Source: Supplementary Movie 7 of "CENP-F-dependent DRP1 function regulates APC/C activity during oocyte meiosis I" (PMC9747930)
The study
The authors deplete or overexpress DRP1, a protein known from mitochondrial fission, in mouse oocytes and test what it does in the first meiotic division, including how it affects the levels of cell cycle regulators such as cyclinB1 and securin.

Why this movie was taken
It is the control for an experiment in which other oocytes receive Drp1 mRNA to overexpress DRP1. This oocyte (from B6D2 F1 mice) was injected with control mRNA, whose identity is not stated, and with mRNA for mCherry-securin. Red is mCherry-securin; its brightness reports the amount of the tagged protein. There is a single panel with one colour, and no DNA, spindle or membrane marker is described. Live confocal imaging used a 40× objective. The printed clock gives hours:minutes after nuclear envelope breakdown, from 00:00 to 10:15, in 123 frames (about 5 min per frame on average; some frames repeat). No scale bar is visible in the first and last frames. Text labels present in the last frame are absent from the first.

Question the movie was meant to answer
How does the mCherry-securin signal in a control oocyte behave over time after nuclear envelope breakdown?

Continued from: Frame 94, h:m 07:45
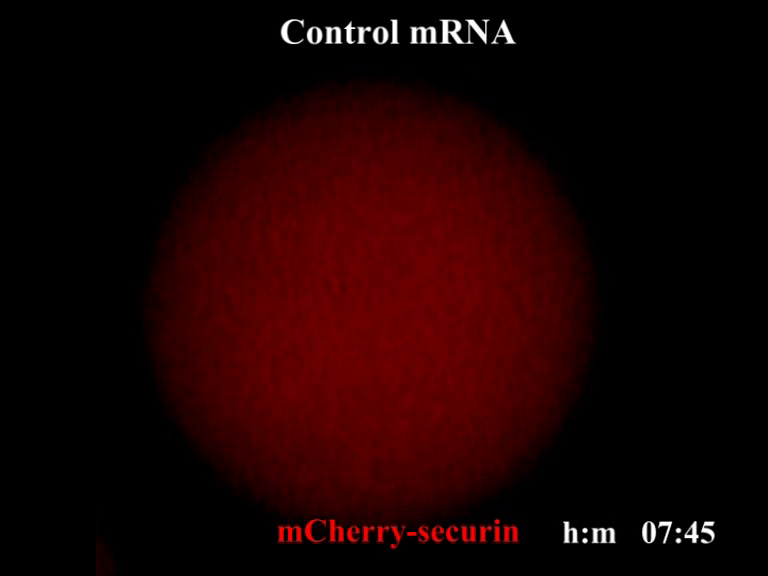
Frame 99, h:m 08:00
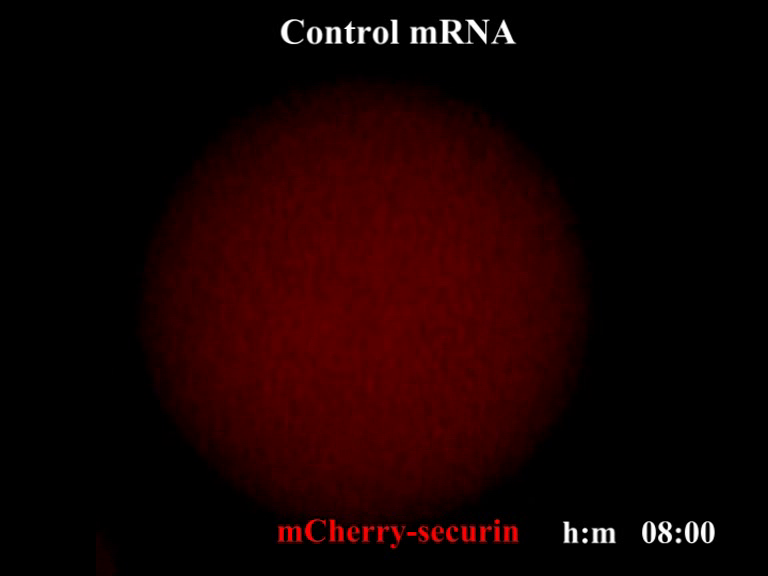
The oocyte is still destroying tagged securin faster than it translates it, and the loss shows no sign of levelling off. The mCherry-securin signal falls in successive steps between 07:45 and 08:00, dimming through the centre and the outer cytoplasm while the cell's outline shifts only slightly. A small movement could not easily dim the whole cell this way, so APC/C-Cdc20 is probably now well released from the spindle checkpoint.

Because translation of the injected mRNA probably continues, the true rate of destruction is likely higher than the net fall suggests. As the pool shrinks, new destruction should increasingly reach securin bound to separase, if the free-pool-first order from other mouse oocyte work holds here. This signal cannot distinguish the two pools.

A diffuse remainder is still present, and the oocyte stays round with no polar body or furrow, so any separase release has yet to produce a visible division.

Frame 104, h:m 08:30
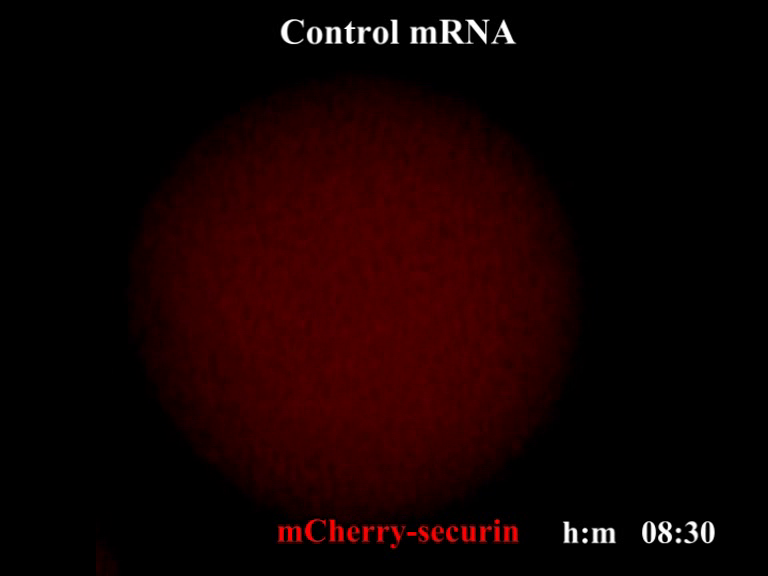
The oocyte has drawn its tagged securin pool down further, but the loss is now slowing. The mCherry-securin signal falls by about a seventh across the cell between 08:00 and 08:30, in steps that shrink from about 7% to 6% to 2%, and ends at a little under half its peak brightness. Less securin remaining to destroy, waning APC/C-Cdc20 activity, or a larger share for new translation and background light could each flatten the curve, and brightness cannot separate them. The neighbour's small visible edge changes little, which slightly weakens a shared illumination change as the cause.

The oocyte also starts to lose its circular outline: by 08:15 to 08:30 one stretch of the margin flattens while the stretch beside it bulges, each by a few per cent of the cell radius. This could be cortical change as the oocyte nears anaphase, or a shift of the optical section, and there is no cortex marker to decide.

The remaining signal is diffuse. In mouse oocytes generally, separase becomes active only more than two hours after securin destruction begins (PMC8280194), and here the fall is less than two hours old. With no furrow or polar body visible, separase has probably not yet been released, though chromosome separation could precede any visible division.

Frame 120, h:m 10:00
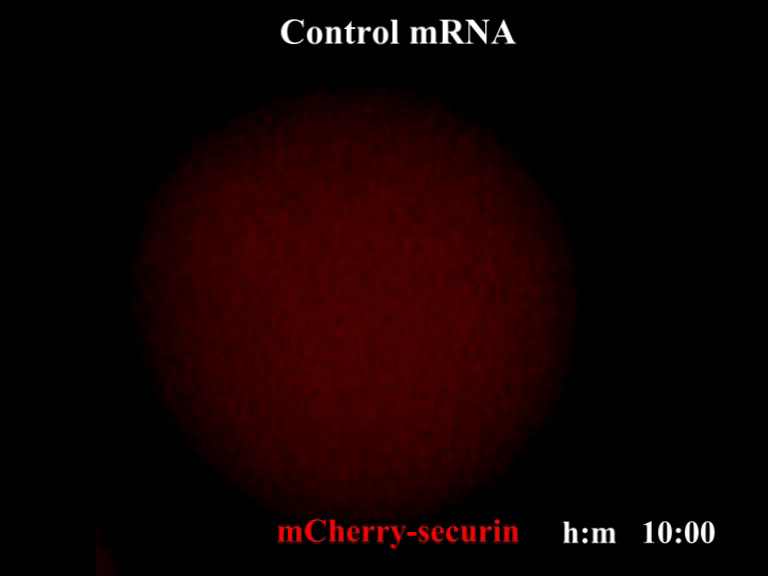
The oocyte has stopped losing tagged securin on balance: the mCherry-securin signal dims by about 6% between 08:30 and 08:45 and then stays flat to 10:00, at roughly two-fifths of its peak brightness. A plateau while signal remains could mean that APC/C-Cdc20 activity is waning, that continued translation offsets it, or that background light makes up part of what is left.

In other mouse oocyte work, securin falls for 2 to 3 hours before the chromosomes segregate (PMC8358270), and separase becomes active only in the last 20 to 30 minutes before polar body extrusion (PMC8280194). The floor reached here, about two hours after the fall began, therefore fits the time when separase could be active.

The oocyte's outline also keeps changing: its visible section shrinks by a few per cent and grows less circular, with a flattened stretch of margin beside a bulging one that persists to 10:00. That would fit cortical remodelling around anaphase or extrusion above or below this plane, but cell rolling or focus drift could do the same. No furrow or polar body is visible, and without a DNA marker, anaphase or extrusion outside this focal plane would be missed.

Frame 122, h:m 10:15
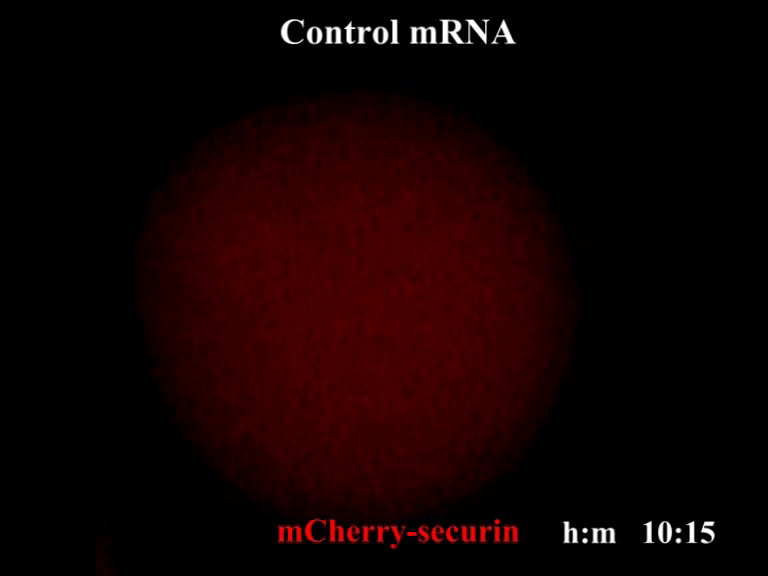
The oocyte ends the recording with its tagged securin held low and perhaps just beginning to recover: the mCherry-securin signal is about 3% higher at 10:15 than at 10:00, slightly above anything in the preceding plateau. The margin on one side softens in the last view, so a focus shift could produce so small a gain, and it is too late and brief to call a rebound. In mouse oocytes generally, securin builds up again after polar body extrusion, as APC/C is restrained for the metaphase II arrest, so the direction would make sense if this oocyte has already divided out of view; that is a guess.

Over the whole movie, this control oocyte accumulated securin until about 06:30 to 06:45, lost most of what it had gained between then and about 08:30, and levelled off from 08:45. That fits delayed APC/C-Cdc20 activation after a long prometaphase. The oocyte's outline is now noticeably less circular than at the securin peak, but no polar body is visible, so the movie shows securin loss but not whether separase was released or meiosis I was completed.

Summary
Securin inhibits separase, the protease that lets homologous chromosomes part in meiosis I. Its level reflects translation against APC/C-driven destruction, which the spindle checkpoint is known to restrain while kinetochores attach. This control oocyte began at 00:00 with a small, diffuse pool of tagged securin that crept up over the first 45 minutes. It was clearly rising by 01:00, nearly doubled in brightness by 03:00, and climbed to a maximum at about 06:30 to 06:45, nearly three times the starting brightness. Translation of the injected mRNA was probably outrunning weak destruction. The balance reversed at about 06:45. Securin fell most steeply between 07:00 and 08:00, returning to a little below its 03:00 level by 07:45. The loss slowed after 08:15 and levelled off from about 08:45, at roughly two-fifths of the peak, close to the 01:00 level and about a fifth above the start. This sequence fits delayed APC/C-Cdc20 activation after a long prometaphase. Loss was cell-wide. No furrow or polar body was visible, although the outline became less circular from about 08:15 to 08:30, so completion of meiosis I was not shown.

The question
In this control oocyte, mCherry-securin rises after nuclear envelope breakdown, peaks at about six and a half hours, falls over the next two hours, and settles at a low level, with at most a 3% upturn at 10:15. The movie answers this clearly for the shape and approximate timing of the curve: 00:00, 03:00 and 06:30 show the rise, and 07:45 and 08:45 show the fall. The timing agrees with other mouse oocyte work, where tagged and endogenous securin peak around 6 to 7 hours and are lost over 2 to 3 hours (PMC8358270). It answers only partly for mechanism. Net brightness cannot separate translation from destruction. Some pictures are held while the clock advances, and others change within one clock reading, so short pauses and step rates are unreliable. Some upward steps also appear at the same clock times in the companion DRP1 overexpression movie, so part of their size may be imaging. One oocyte shows neither normal variability nor any effect of DRP1.

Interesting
The fall is much faster than the rise: six and a half hours of accumulation is mostly reversed within two. This could mean APC/C-Cdc20 switches on fairly sharply while translation continues. I am confident of the asymmetry, less of its cause. Blocking translation or the proteasome near the peak would separate synthesis from destruction.

Tagged securin stops falling while signal remains. This could be balanced turnover, a protected pool, or background. I am confident of the plateau but not its meaning. In the study's IgG-injected control, securin falls to a minimum by about 09:00 and then recovers visibly by 10:00, so a longer recording might show whether the slight final upturn here is the same recovery. Imaging uninjected oocytes and a non-degradable securin would set the limits of the plateau.

By 10:15 the oocyte's section is slightly smaller, with one flattened stretch of margin beside a bulge, yet has no visible polar body. The change in outline is real in the images, growing from about 08:15 to 08:30 as securin nears its floor, but its cause is uncertain. The oocyte might have extruded a polar body outside the focal plane, changed cortical tension, or simply rolled or moved out of focus. Z-stacks with DNA and membrane markers would show whether chromosomes separated and how division relates to the securin minimum.

